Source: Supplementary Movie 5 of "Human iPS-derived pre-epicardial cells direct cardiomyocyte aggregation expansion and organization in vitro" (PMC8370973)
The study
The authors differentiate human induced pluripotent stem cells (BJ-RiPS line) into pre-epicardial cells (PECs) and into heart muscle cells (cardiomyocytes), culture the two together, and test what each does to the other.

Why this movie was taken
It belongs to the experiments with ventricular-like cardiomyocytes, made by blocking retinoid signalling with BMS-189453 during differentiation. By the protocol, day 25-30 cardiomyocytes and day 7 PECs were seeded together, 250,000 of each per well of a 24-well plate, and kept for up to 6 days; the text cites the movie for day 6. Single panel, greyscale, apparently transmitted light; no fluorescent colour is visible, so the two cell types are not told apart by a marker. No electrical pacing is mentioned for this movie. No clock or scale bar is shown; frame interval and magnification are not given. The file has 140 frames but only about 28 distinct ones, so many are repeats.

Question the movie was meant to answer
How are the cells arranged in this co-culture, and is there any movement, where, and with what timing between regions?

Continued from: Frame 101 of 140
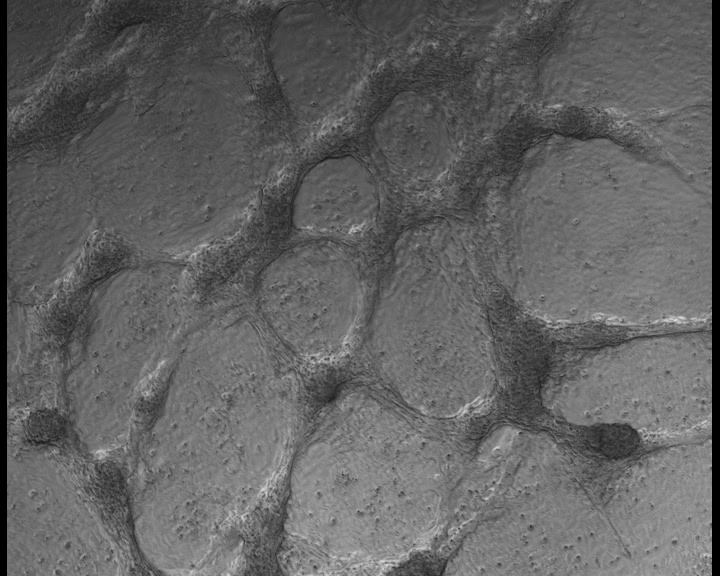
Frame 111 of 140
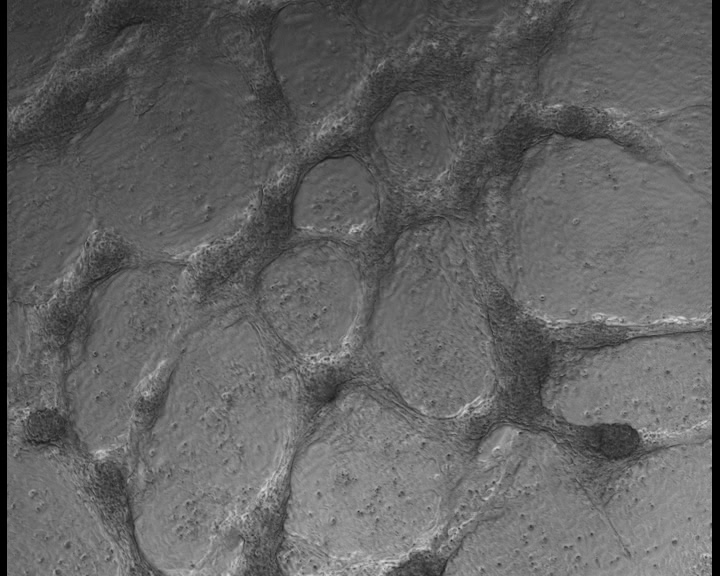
The network is almost back at rest and no second beat begins over about two more distinct images. About a tenth of the peak shortening remains and is still fading. The dense knob has returned to within about a tenth of a pixel of its earlier distance from the broad node, and the bay and the triangular web beneath the knob have regained their shape. The knob's darkening has also gone, which fits an aggregate that thickened while its cells were shortened and spread again as they relaxed.

The cells are thus between beats again, and here that wording rests on a beat that was seen. In cardiomyocytes generally, this is diastole: calcium is low, few cross-bridges are attached, and the next contraction waits for the next action potential. Regional differences are now too small to time, so this interval adds nothing about the order of activation.

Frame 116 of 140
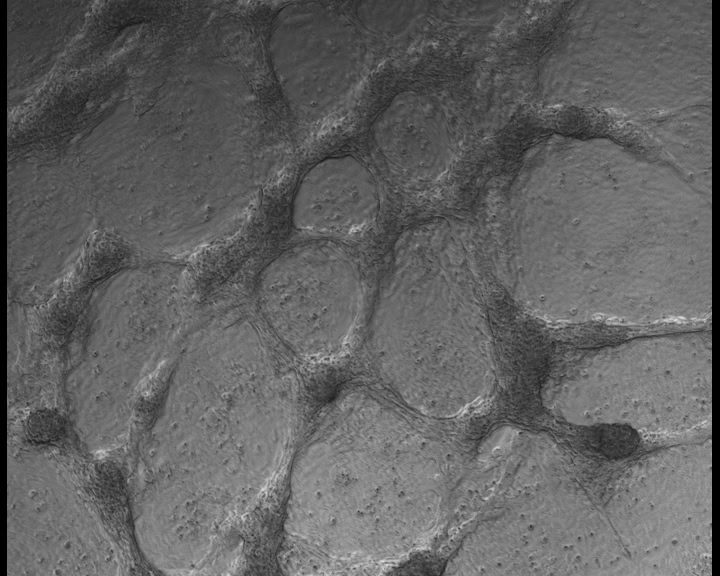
The co-culture stays relaxed, with no new contraction over this interval. The tissue between the broad node and the small central node has regained its resting layout: the node's waist, the lower rim of the oval opening and the arched roof of the pocket are all close to their positions before the beat. The linking cord, which had bowed toward the oval opening during the contraction, lies almost straight again.

A residue of just under a tenth of the peak displacement still fades across the network. Such a slow tail probably reflects viscous recoil of matrix and thick cords, perhaps with a little remaining calcium-dependent tone; the frames cannot tell which. That the shape is restored at every node suggests one beat leaves no visible rearrangement of junctions or anchors. This step adds one distinct image and no further timing between regions.

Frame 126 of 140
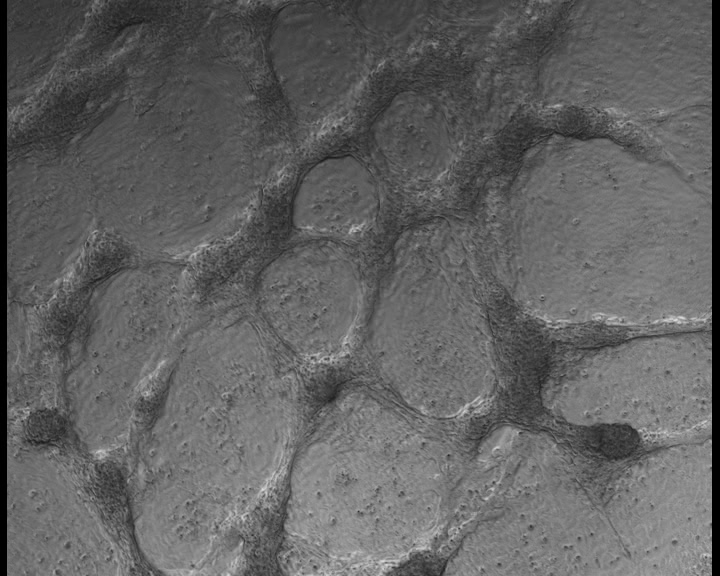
The cardiomyocytes remain between beats, and the network settles further over about two more distinct images. Only about seven per cent of the peak shortening is left, and it is spread over the same cords in the same directions, so this is the end of one relaxation rather than weak new twitching. The dense knob, its stalk, the beaded strand and the triangular web all lie close to their resting places, and the knob shows no fresh darkening.

A quiet stretch this much longer than the contraction itself points to a slow rhythm. Spontaneous firing needs the membrane to drift back to threshold, and cardiomyocytes with a more negative resting potential usually take longer. In another human iPS-derived system, contact with epicardial cells lowered beating frequency (PMC12365841). Nothing in this co-culture alone can show that the pre-epicardial cells set its pace.

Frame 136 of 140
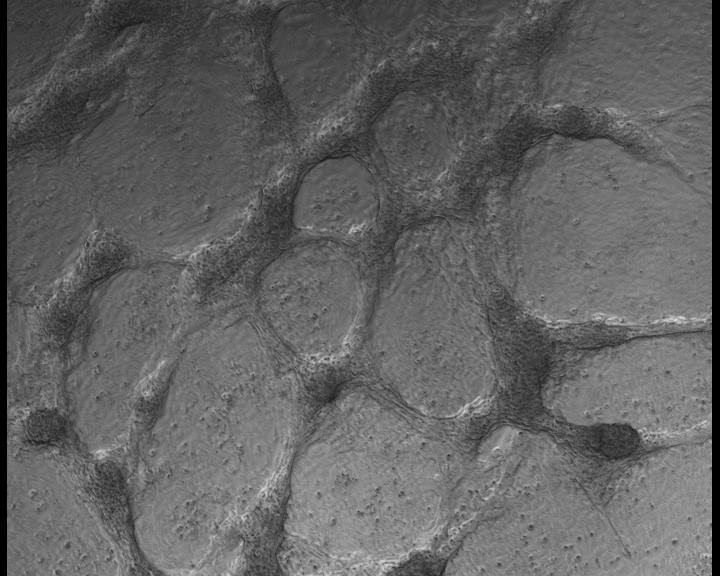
The network ends the file nearly at rest, with about five per cent of its peak shortening still fading and no second contraction. The broad node's waist, the rim of the oval opening, the arched pocket and the bay leading to the dense knob have returned to the layout they had before the beat, to within about a tenth of a pixel.

The recording therefore holds one complete contraction and most of its relaxation. Thick, continuous cords shortened together and recoiled along the same paths, which shows a network that is mechanically joined and activated almost as one. Electrical coupling through gap junctions is the likeliest reason that all regions in view moved within about one image interval of each other, but mechanical pulling between cords also contributes, and neither voltage nor calcium is reported.

One beat gives no rate. The pause after it has already outlasted the contraction several times over, which fits slow spontaneous firing.

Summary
Human iPS-derived ventricular-like cardiomyocytes and pre-epicardial cells, about six days into co-culture, form a branching network of thick cords, nodes and dense knobs around rounded areas of thin sheet or bare substrate. From frame 1 to frame 66 it shows no visible contraction. By frame 71 the whole network is shortening. It is most contracted at frames 76 to 81, about half relaxed at frame 86, down to roughly a quarter at frame 91, and then settles slowly, with about five per cent of the shortening left at frame 136. This is one contraction and its relaxation.

The movement is small, averaging about half a pixel in the moving tissue and reaching one to two pixels, so it is easily missed by eye. The knob and broad node approach each other by about one per cent, while most sheets stay nearly still. Probably an action potential raised calcium, sarcomeres shortened, and gap junctions carried current through the cords. The cords return to their earlier shapes, so their resting form is probably held by non-muscle actomyosin, junctions and matrix.

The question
Arrangement is clear: the cells gather into continuous cords and nodes, although without markers the positions of the two cell types within them are unknown. Movement is also clear: cords, nodes and knobs throughout the field take part in one beat. Timing is partly answered. All regions begin between frames 66 and 71, so they are nearly synchronous, but not perfectly. The long cord below the small central node, the spindle-shaped cord and their neighbours lead; the broad node and the dense knob follow; the arched cord and the cords beyond it come last. The early group also relaxes first. The lag from first to last is about half an image interval, sometimes somewhat more.

This fits conduction through a coupled network, but contraction timing need not trace excitation, load differs between cords, and a line-by-line camera readout could add to the lag along one axis. With unknown real time, no conduction speed or beat rate can be given. Another movie of the paper shows ventricular-like cardiomyocytes contracting without pre-epicardial cells, but its file replays the same short sequence and its conditions are not matched, so the effect of pre-epicardial cells cannot be judged here.

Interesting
First, the staggered order holds in both contraction and relaxation, and in local compression as well as displacement. This could mean excitation enters from the small-node side and crosses the cords. Confidence is high in the order and moderate in the cause. Fast voltage or calcium imaging, with a gap-junction blocker, would test it.

Second, the quiet start may not be full rest. From frame 1 to frame 66 the cords creep in the same pattern as the late relaxation, by about five per cent of the beat and far below visibility. An earlier, unseen beat that was still fading would explain this, and would mean a slow, repeating rhythm with at least about as many images between beats as the file contains. Confidence is moderate. A longer recording with real times would settle it. In another human iPS-derived co-culture, epicardial cells lowered beating frequency (PMC12365841), so a matched cardiomyocyte-only culture is needed.

Third, relaxation has a fast and a slow phase, as described in iPS-derived cardiomyocyte sheets (PMC7511828), where the slow phase was tentatively tied to calcium export. Here matrix and any pre-epicardial cells in the cords might add viscous recoil. This is a guess. Blocking sodium-calcium exchange, and comparing recoil with and without pre-epicardial cells, would separate the two.

